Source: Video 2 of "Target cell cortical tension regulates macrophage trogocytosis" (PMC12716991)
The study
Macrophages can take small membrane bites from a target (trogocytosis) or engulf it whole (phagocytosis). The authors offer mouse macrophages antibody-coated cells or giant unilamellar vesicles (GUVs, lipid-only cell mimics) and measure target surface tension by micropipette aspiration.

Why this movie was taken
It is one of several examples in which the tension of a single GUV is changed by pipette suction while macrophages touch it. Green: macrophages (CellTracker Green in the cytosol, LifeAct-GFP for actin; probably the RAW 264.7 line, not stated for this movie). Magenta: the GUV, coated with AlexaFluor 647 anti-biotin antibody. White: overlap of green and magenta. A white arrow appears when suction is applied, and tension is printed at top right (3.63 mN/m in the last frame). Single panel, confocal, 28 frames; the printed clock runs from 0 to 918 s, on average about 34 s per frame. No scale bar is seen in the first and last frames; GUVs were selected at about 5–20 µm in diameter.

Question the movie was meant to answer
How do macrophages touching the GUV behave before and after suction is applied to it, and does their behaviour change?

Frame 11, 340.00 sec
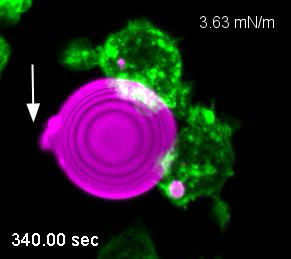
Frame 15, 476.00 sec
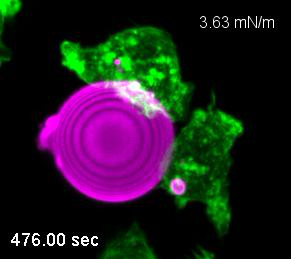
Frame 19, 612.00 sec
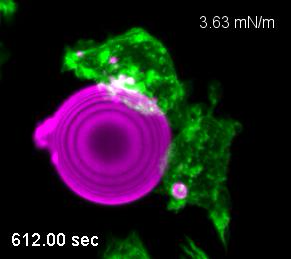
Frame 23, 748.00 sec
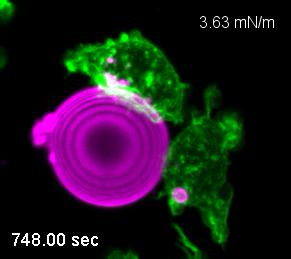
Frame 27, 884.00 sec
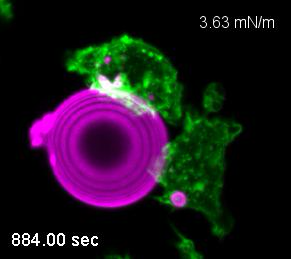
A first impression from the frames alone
Bright antibody puncta lie where macrophage overlap is receding. Frames: small antibody spots brighter than the surrounding vesicle face appear at the inner edge of the contact at 544-578 s. One or more remain through about 680-714 s, with little macrophage signal on them, while the overlap there thins. Earlier notes do not explain them. Established: antibody bound to a fluid bilayer should disperse unless clustered or held. Inference: they could be cross-linked antibody clusters left behind as receptors let go, small membrane buds, or macrophage membrane left on the target (reverse transfer).

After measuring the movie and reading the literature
Antibody spot stays at macrophage's contact edge
In one movie, one bright antibody spot on a lipid vesicle stays within about three pixels of the macrophage's contact edge while that edge shifts, which fits the cell holding it better than leaving it behind, though the cause was not tested.

A macrophage grips antibody on its target through Fc receptors. On a purely lipid vesicle the antibody is anchored to fluid lipid, so a bright spot that persists is probably clustered, budded or held. The first reader saw such spots where the upper macrophage's contact was thinning and suggested they might be left behind. What can be counted is one spot, at one of two contacts, with no matching event in three other movies. Its nature cannot be tested here: there is no lipid or receptor label and no z-stack.

The spot is real. In frames 17-22 it stands out in the antibody channel, 15-25 robust standard deviations above background once the optical-slice rings are removed. Bare vesicle face reaches 6-7 in frames 17-20 and about 13 in frames 21-22. The lower macrophage's margin shows no equivalent, and green bleed-through is too small to make it. It is not special within the contact, which nearly always holds spots as strong by a plain filter.

Two parts of the description change. A corner feature is already present from frame 12, so the spot probably does not appear at 544 s; earlier frames are saturated. And it is not seen to be abandoned: in frames 17-21 it lies 1-3 pixels outside the macrophage boundary, and green covers its position again from frame 22.

Whether the edge tows it is less certain. Radii of spot and edge correlate at 0.89 over 12 frames, but both trend, and their steps correlate at only about 0.44. The search was confined to the contact region, and the track jumps at frame 22, where identity may break. Steps of about 2 pixels per 34 s are still far smaller than free diffusion should give (inference, with an approximate pixel size).

The best reading is that the macrophage holds it, as a flat receptor-antibody cluster or a small membrane bud. A loose vesicle trapped at the edge is a serious rival, since Video 1 shows such objects, including at the contact rim.

The source paper reports bites carrying lipid and antibody and mentions Fc-receptor clustering, but Fig. 3 does not follow spots on the vesicle face. The nearest precedent used the same anti-biotin/biotin-lipid linkage: on flat bilayers, macrophages form IgG clusters that move with the cell edge and then inward. Antibody-rich RAW-cell contacts with punctate uptake are also known. This is a single, modest example of a known kind.

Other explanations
1. Small satellite vesicle or lipid aggregate caught at the contact edge (about 25%). For: loose vesicles drift past, Video 1 has blobs attached to the vesicle and spots at the contact rim, and the size fits. Against: the Video 1 bare-face dots are gone by frame 9, whereas this spot stays at the edge for at least 5 frames and probably longer. If the object is stuck to the macrophage, this rival is not excluded.
2. Cluster left behind as receptors let go (about 3%). Against: never more than 2.8 px from the edge; green covers the position again from frame 22.
3. Macrophage membrane deposited on the target (about 2%). Known for CD32; not testable here, and green on the spot is low.
4. Projection overlap or ring artefact (about 2%). Against: 15-25 SD, fills a dark ring gap, absent at the lower contact. Its height above or below the vesicle is unknown.
5. Green bleed-through: excluded (slope about 0.05).

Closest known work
Nearest, PMC4789268 (opened), Lin et al. 2016. Same chemistry: anti-biotin IgG on a fluid bilayer with 1 mol% biotin-PE. Mouse macrophages form FcgR-IgG microclusters that move with the pseudopod edge, then toward the cell centre. Differs: flat supported bilayer, TIRF, bone marrow macrophages, spreading contact, no trogocytosis. Left as new: only one similar-looking spot at a shifting edge on a free, curved vesicle under tension.
PMC3022012 (opened): RAW264.7 on rituximab-coated B cells; interfaces enriched in antibody, taken in as submicron puncta. Differs: living target that itself polarises antigen.
PMC11031382 (opened): CD32-positive patches deposited on T cells. Reverse transfer is real elsewhere, but other cells and label.
PMC12716991 (source, opened): bites from GUVs carry lipid and antibody.
PMC11838726: preprint of the source, seen in search only.

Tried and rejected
Plain Laplacian-of-Gaussian scoring separated the spot poorly from the z-rings (31 against 23 at frame 17, 28 against 26 at frame 18, below the bare maximum in frames 14-16), so rings were removed first. Rim bumps in frames 1-10 as freely moving satellites gave too few detections. An 8-SD dot search in Video 1 missed dots seen by eye; ranking by raw contrast found them in frames 7-8. The first bleed-through test was spoiled by white clock text and redone without it. Contact-wide antibody enrichment was not used as proof because the bare left flank is also bright. The r = 0.89 edge correlation was not kept as proof of towing, because both series trend and steps give only about 0.44 (by hand).

